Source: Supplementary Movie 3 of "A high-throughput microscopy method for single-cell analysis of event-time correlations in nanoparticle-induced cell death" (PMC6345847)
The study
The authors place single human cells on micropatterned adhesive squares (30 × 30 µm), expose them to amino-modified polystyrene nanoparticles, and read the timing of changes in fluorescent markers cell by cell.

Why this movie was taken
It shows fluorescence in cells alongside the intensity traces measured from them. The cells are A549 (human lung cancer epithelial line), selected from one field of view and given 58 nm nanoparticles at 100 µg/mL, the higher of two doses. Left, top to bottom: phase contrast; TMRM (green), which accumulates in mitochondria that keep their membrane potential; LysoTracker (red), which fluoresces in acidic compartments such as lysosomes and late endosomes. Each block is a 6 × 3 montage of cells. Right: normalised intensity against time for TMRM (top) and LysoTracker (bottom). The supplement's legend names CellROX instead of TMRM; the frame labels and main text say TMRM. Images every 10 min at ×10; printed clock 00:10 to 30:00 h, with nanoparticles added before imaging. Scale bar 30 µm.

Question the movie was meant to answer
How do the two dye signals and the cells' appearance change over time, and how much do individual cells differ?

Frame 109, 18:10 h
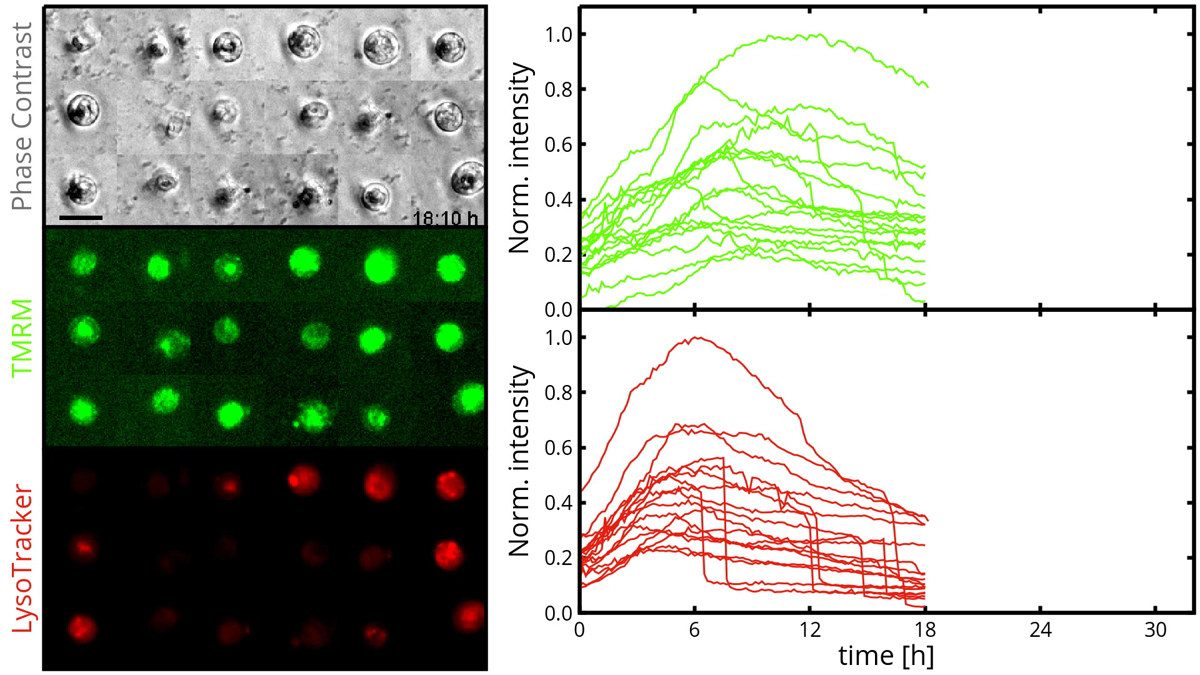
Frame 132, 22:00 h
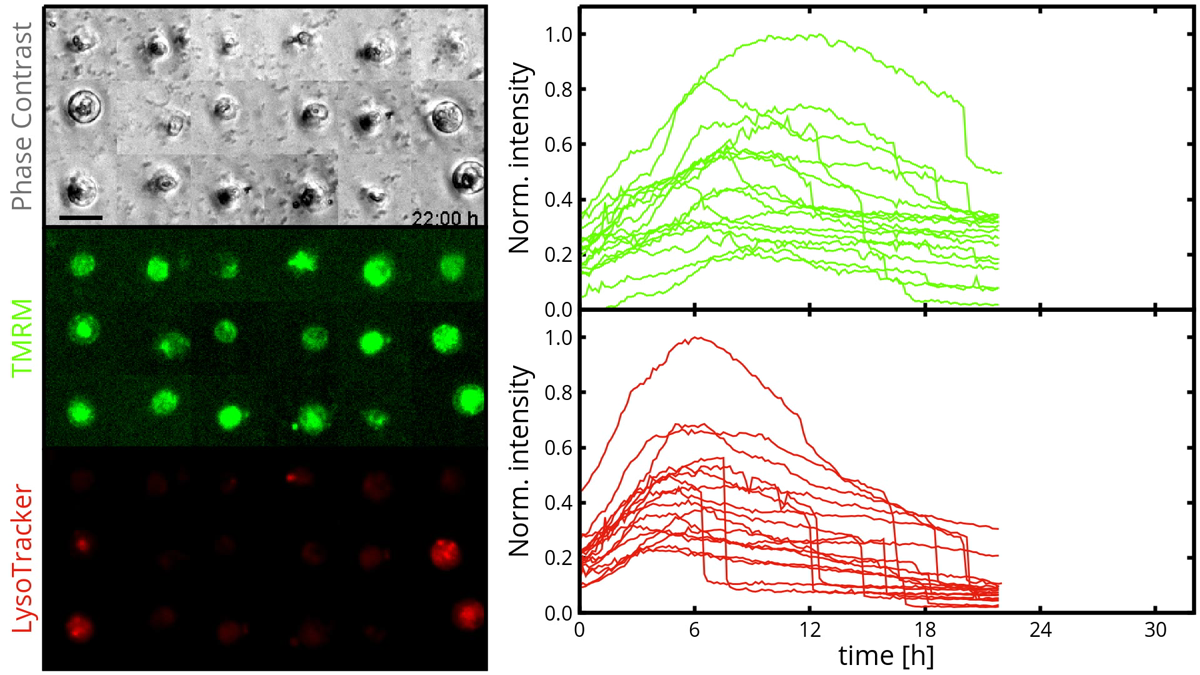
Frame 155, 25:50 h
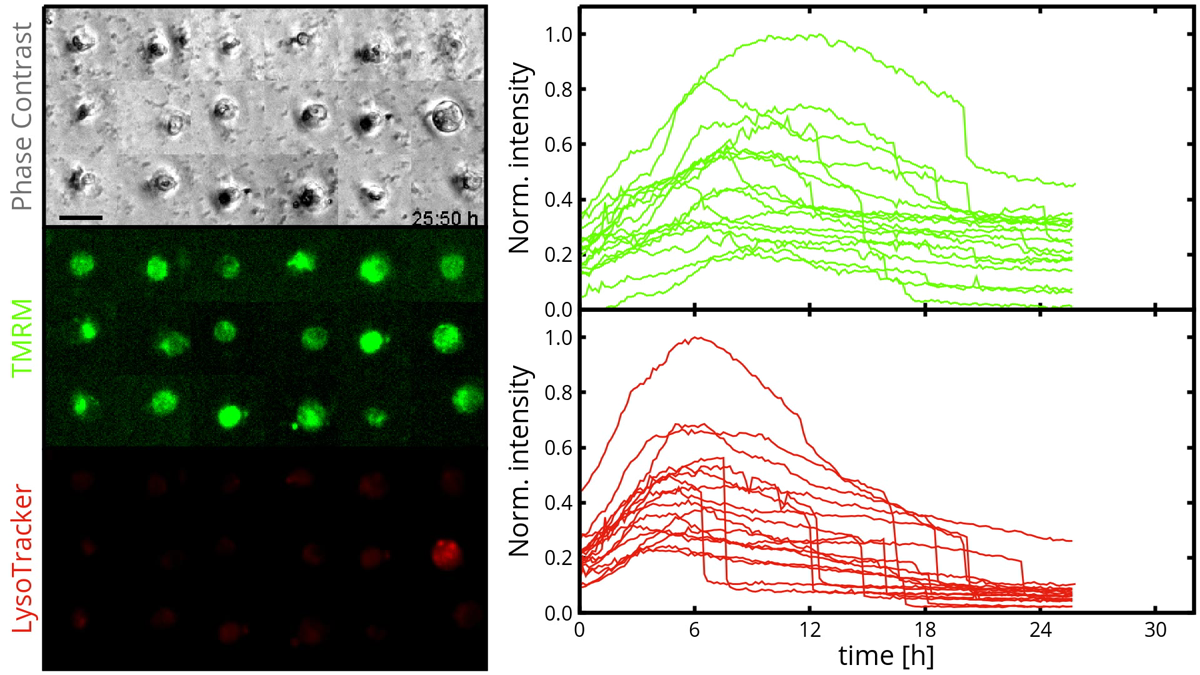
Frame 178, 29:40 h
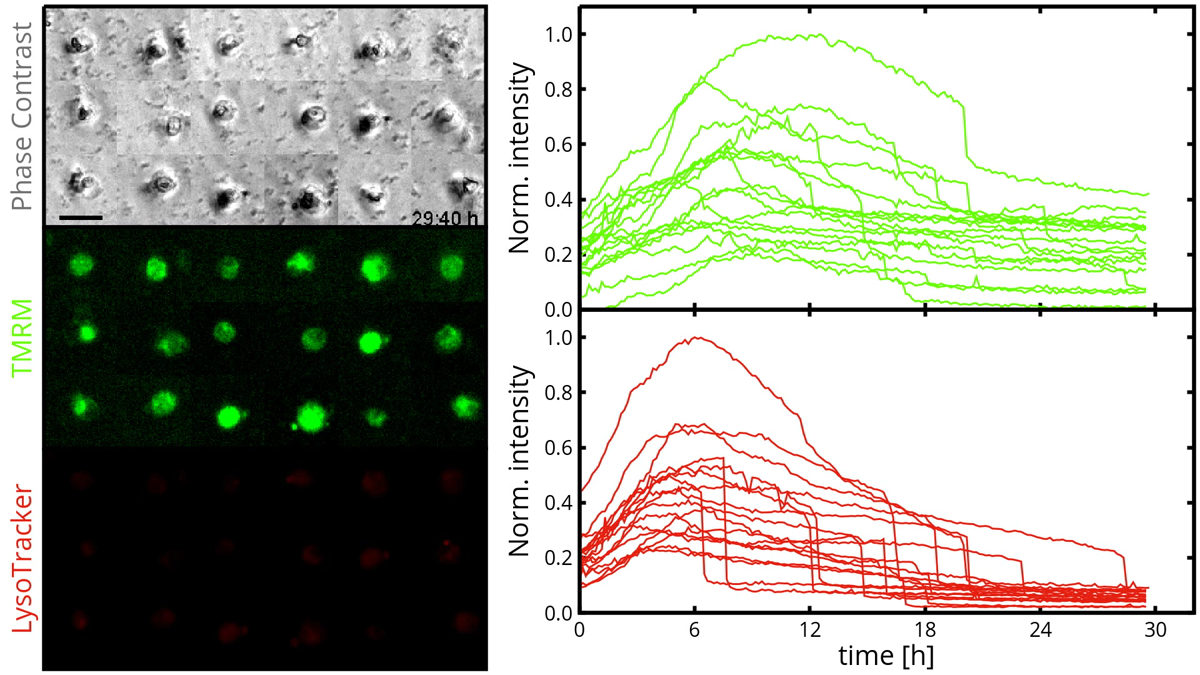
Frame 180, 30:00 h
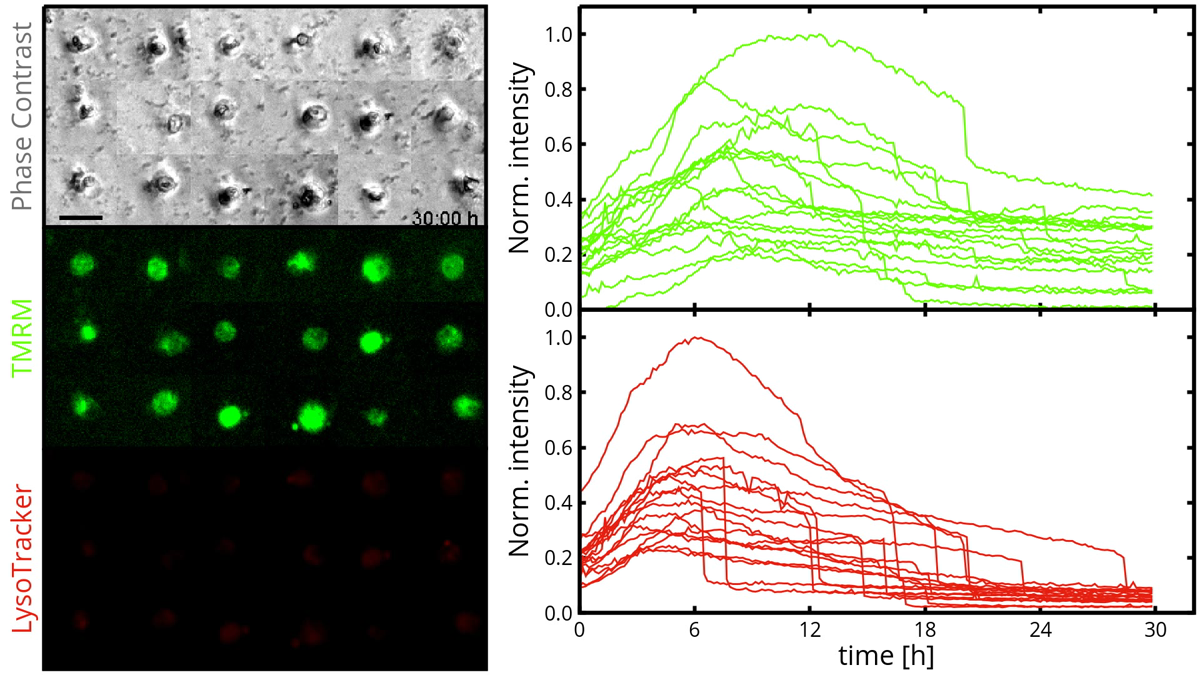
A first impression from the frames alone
A dead cell regains TMRM signal more than ten hours after it collapsed. Seen: after loss of outline and LysoTracker this cell shows patchy, granular TMRM, then becomes a fuller, brighter disc over roughly the last 5 h, while other dead cells stay level or dim and the cell-free haze fades. Established: TMRM follows membrane voltage, which a lysed cell should not rebuild. Inference: the corpse may gain new dye-binding sites, for example denatured protein, exposed nucleic acid or particle aggregates, or dye may unquench. If the channel is CellROX, as the supplement's legend says, post-mortem oxidation could raise it. Any of these would undermine late TMRM as a voltage readout.

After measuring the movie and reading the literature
One dead cell's mitochondrial dye brightens again late
In one of eight dead lung cancer cells that could be followed for at least twelve hours after collapse, the remains brightened again in the channel labelled as a mitochondrial voltage dye; the cause was not tested, though dye binding or trapping in debris seems likelier than a recovered voltage.

The decisive tests are missing. No FCCP, dye-free control, membrane-integrity dye or raw data exist for this cell, so the brightening can be shown but its cause cannot.

A549 cells given a high dose of amino-polystyrene nanoparticles die one by one. The fourth cell in the bottom row loses its outline, LysoTracker and part of its green signal at about 14.2 h. The remains fade for ten hours and then brighten. Background-subtracted green goes from 86 at frame 149 to 121 at the end, a factor of 1.39 that clipping makes a lower bound; unsaturated pixels give 1.44-1.45. The break from trend is at frames 157-158, about 26.3 h. A neighbouring droplet and the halo stay flat, background and red fall, and phase texture is steady. Display change or bleed-through do not fit; settling in depth is not excluded.

This is one cell. Two tiles show the same cell, leaving 17, and only eight were followed for at least 12 h after collapse. The other seven rise by at most 6%. Two cells with shorter follow-up count against the target being unique: one rises 13% and refills from a crescent to a fuller disc, another rises 14% and falls back. The movie's own plot also holds two late-rising green traces that I could not assign.

A cell that lost its outline twelve hours earlier is unlikely to be rebuilding voltage. Dyes were not washed out, and rhodamine probes can bind cell constituents, be modified and trapped or unquench. That is the likeliest reading, at about 50%, but it is inference and does not say why this corpse and not seven others. The supplement calls the channel CellROX; CellROX would make late oxidation possible. Text and frame label say TMRM, and trace shape does not settle it. None of four CellROX cells in Movie 2 shows an abrupt rise, at a lower dose.

The source paper plots the same kind of event: in Fig. 2b several TMRM traces rebound after breakdown and the example climbs above its fit. I found no discussion of it. Figs 3, 4 and Supplementary Fig. 2 show only breakdown times, and the fit assumes a constant final level. What remains new is the long delay and the visible corpse.

The authors' event time for this cell, if it was used, precedes the rise, so the effect on their conclusions should be small. It is a caution against reading late TMRM signal as voltage. The next step is raw data for all dead cells, aligned on collapse, with FCCP added late.

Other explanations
1. Channel is CellROX Green, as the supplement legend says: late oxidation or dye reaching DNA (about 20%). For: dome-shaped green traces look more like CellROX than TMRM in Fig. 2b. Against: text and frame label say TMRM; Supplementary Fig. 1 also shows rising TMRM traces; 0 of 4 CellROX cells in Movie 2 do this, at a lower dose. 
2. Vertical settling, focus or display artefact (about 13%). For: 10x widefield, clipped 8-bit, one cell. Against: flat droplet, flat halo, falling background, no comparable rise in other tiles. 
3. Autofluorescence or particle aggregates (about 8%). For: specks accumulate. Against: corpse phase steady, red falls; no dye-free control. 
4. Real repolarisation (about 6%). For: Fig. 2b TMRM traces rebound. Against: outline and LysoTracker lost 12 h before; smooth disc. 
5. Microbial growth taking up dye (about 3%). Against: no texture change.

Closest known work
Nearest, PMC6345847 (opened; the source): Fig. 2b plots TMRM rebounds after breakdown in A549 at the same dose. What is left as new is only the delay (about 12 h) and the link to one visibly collapsed corpse. 
PMC3587568 (opened, passages): FCCP-insensitive TMRM increase from unquenching; differs in living neurons and micromolar dye. 
PMC8745654 (opened, passages): rhodamine probes can bind or be modified so that signal departs from potential; differs in Rh123, no corpse. 
PMC4169620 (opened, passages): PS-NH2 and TMRM in several cell lines including A549, endpoint; TMRM falls. 
PMC5003484 (search result only, not opened): same arrays and PS-NH2 beads with pSIVA and PI.

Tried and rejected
Whole-tile intensity with a percentile background gave undefined red values; replaced by fixed masks. Comparing all tiles at one clock time was unfair to late-dying cells; replaced by a collapse-aligned search, which cut the comparison from 16 to 7 other cells and exposed 13-14% rises in two shorter-followed tiles. Collapse times for (0,2) and (2,4) are approximate. Display rescaling and bleed-through: not supported by droplet, background and red. Matching the plotted trace rising at 25-27 h to this cell: rejected on timing and absent 14.2 h step. Searches returned no paper on a late TMRM rise in lysed cells; titles and abstracts only.

